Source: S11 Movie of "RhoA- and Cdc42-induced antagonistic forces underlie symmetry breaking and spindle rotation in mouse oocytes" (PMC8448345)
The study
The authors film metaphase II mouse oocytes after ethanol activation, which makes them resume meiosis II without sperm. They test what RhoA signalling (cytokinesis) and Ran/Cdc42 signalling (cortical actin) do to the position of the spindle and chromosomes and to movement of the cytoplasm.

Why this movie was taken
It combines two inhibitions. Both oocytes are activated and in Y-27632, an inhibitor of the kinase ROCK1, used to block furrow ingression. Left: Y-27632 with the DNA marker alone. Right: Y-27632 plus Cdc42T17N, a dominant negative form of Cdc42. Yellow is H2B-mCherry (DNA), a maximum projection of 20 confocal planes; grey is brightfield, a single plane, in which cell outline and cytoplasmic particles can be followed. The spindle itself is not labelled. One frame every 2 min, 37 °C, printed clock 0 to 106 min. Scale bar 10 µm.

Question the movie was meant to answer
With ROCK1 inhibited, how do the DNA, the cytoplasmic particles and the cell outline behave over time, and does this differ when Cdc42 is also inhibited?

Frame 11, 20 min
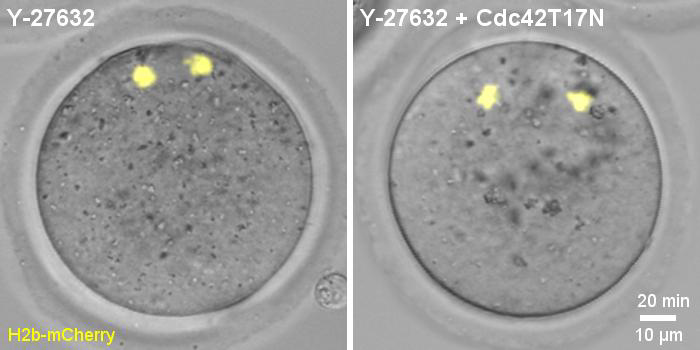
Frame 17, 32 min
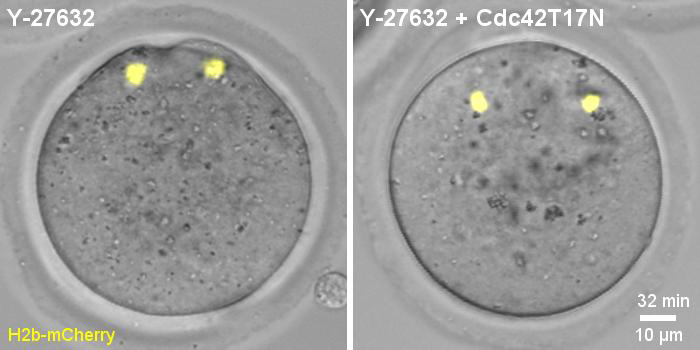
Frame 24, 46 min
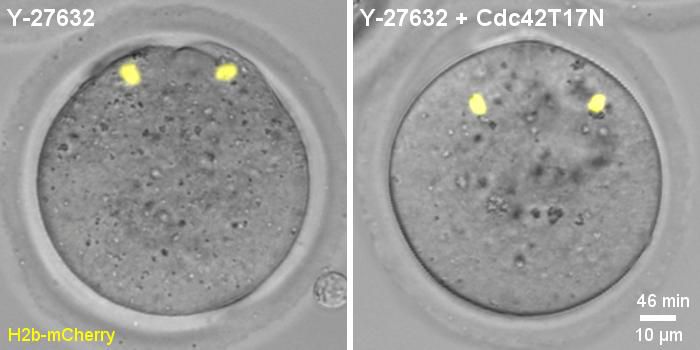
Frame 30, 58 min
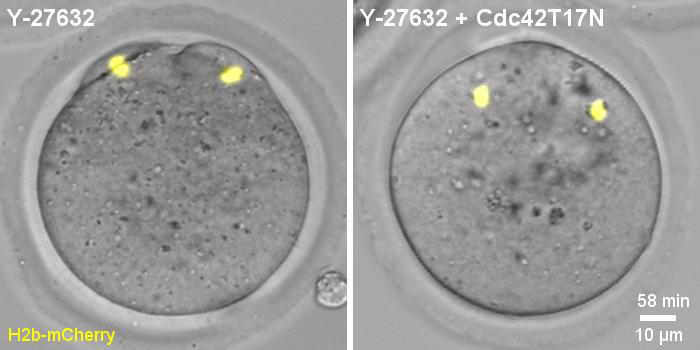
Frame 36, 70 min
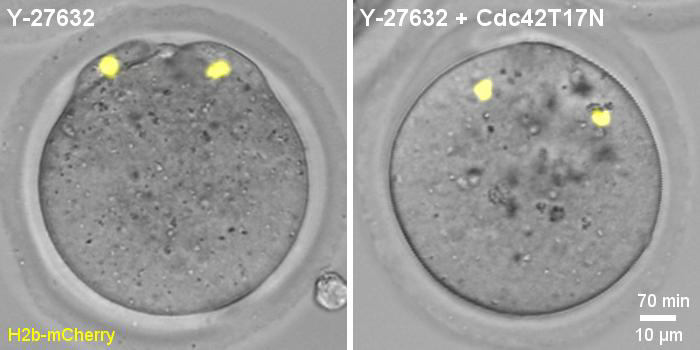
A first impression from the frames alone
Metaphase-like streaming toward chromatin persists through anaphase when ROCK is inhibited. Seen (slow drift measured in the notes): central particles move toward the chromatin and lateral ones return from about 20 min to the end, weakening at 70-84 min and then recovering. The Cdc42T17N egg shows no such loop. Established: the actin cap drives circulation in this direction in metaphase II. Inference: cap-driven flow is not switched off at anaphase but is normally masked by furrow-driven flow. Streaming also continues after one cap has become two bulges, so two caps may feed one shared central stream.

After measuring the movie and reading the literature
Egg's metaphase-like flow persists without a furrow
In one activated mouse egg with furrowing blocked, the cytoplasm keeps flowing slowly toward the chromosomes and back along the sides for over an hour, and in one egg with Cdc42 also blocked it does not; the paper already measured this in 12 and 14 eggs and explained it the same way.

Not tested, and not testable here: whether Arp2/3 drives this anaphase flow, and whether it repeats in other Y-27632 eggs, since no other movie opened has that drug. The claim rests on one egg per condition in the pixels, and on the paper's 12 and 14 eggs beyond that.

In a metaphase II mouse egg, the actin cap over the chromosomes drives a slow loop: up the middle toward the chromosomes, back along the sides. In anaphase the furrow reverses it. The first reader proposed that with ROCK blocked the metaphase-like loop continues, and that it is absent when Cdc42 is also blocked.

The pixels agree. In the Y-27632 egg, central cytoplasm moves toward chromatin at 0.10-0.15 µm/min for most of 12-78 min while the flanks return at 0.02-0.07. Seven of eight windows exceed a null made by flipping frame order; 0-18 min is at its edge. Removing rotation leaves the result unchanged. The dip near 72-90 min and recovery are present. The Cdc42T17N egg shows the loop in none of eight windows, although three pass the null slightly in the reverse direction, so 'no flow at all' is not proved for it.

Other movies agree in part. Four of four furrowing panels flow the other way. With Bi-2536, one of two eggs shows a similar loop above its null; the other leans the same way but is not separable from its rotation.

The favoured explanation is cap-driven flow unmasked by loss of the furrow. The bulges grow during the strongest flow, so they may contribute early. They cannot easily explain the late flow, which recovers after the outline has stopped changing.

The source paper reports the same observation and explanation: in the text, as averaged maps in Fig 6F, in the Discussion, where masking is stated, and in both reviewer letters. S4 Fig shows two caps surviving the drug. The nearest other paper I opened, PMC4966953, links the metaphase loop to the cap. The finding is sound and already published.

What is left is small. In this one egg, the stronger side of the stream shifts right, left, right and left between the chromosome clusters; the direction agrees across three lags and between halves with no shared frames. The differences are small, the plane is single and the cause is untested. Flow maps in several planes for each Y-27632 egg, with CK-666 added once the loop runs, would decide it.

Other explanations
1. Bulge growth draws cytoplasm up. For: timing does not separate it early; the lower-outline radius falls 137.5 to 134.0 px by 50 min, about three quarters of its total fall, while flow is strongest. This corrects my earlier claim that flow peaks before the bulges. Against: after 70 min the radius is flat (132.8-133.0), yet flow recovers to -0.145; the flanks stream back. As sole cause about 10%; as an early contributor it is not excluded.
2. Drift or rotation. Against: outline registration and the rotation-free measure. About 2%.
3. Cdc42T17N egg simply unhealthy or hard to track. Against: its correlation peaks are at least as high, chromosomes separate, and the paper's 14-egg average is flat. About 3%.

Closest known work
PMC8448345 (source paper, opened): same movie, condition and conclusion, averaged over 12 and 14 eggs; nothing in the main claim is left as new, only the single-egg time course and side shifts. PMC4966953 (Niwayama 2016, opened): nearest other paper; same loop in meiosis II mouse oocytes, with stress at the actin cap; no ROCK inhibition or two-cap case in the passages read. PMC3523671 (Yi 2011): could not be opened; known through citations as Arp2/3-driven metaphase II streaming. PMC3179692: abstract opening seen only.

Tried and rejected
Random-pair null: rejected as uninformative, replaced by the direction-flip null. Simple centre-minus-side flow in Bi-2536 eggs: confounded by rotation, replaced by the rotation-free measure, which helps in 1 of 2. 'Flow peaks before bulges': withdrawn. Steady two-way split of the stream: not supported; the upper-band sideways velocities do not diverge consistently. Odd/even correlation of 0.92 (0.62 in the other egg) used shared frames, so disjoint halves were added. Six searches found no two-cap streaming study.

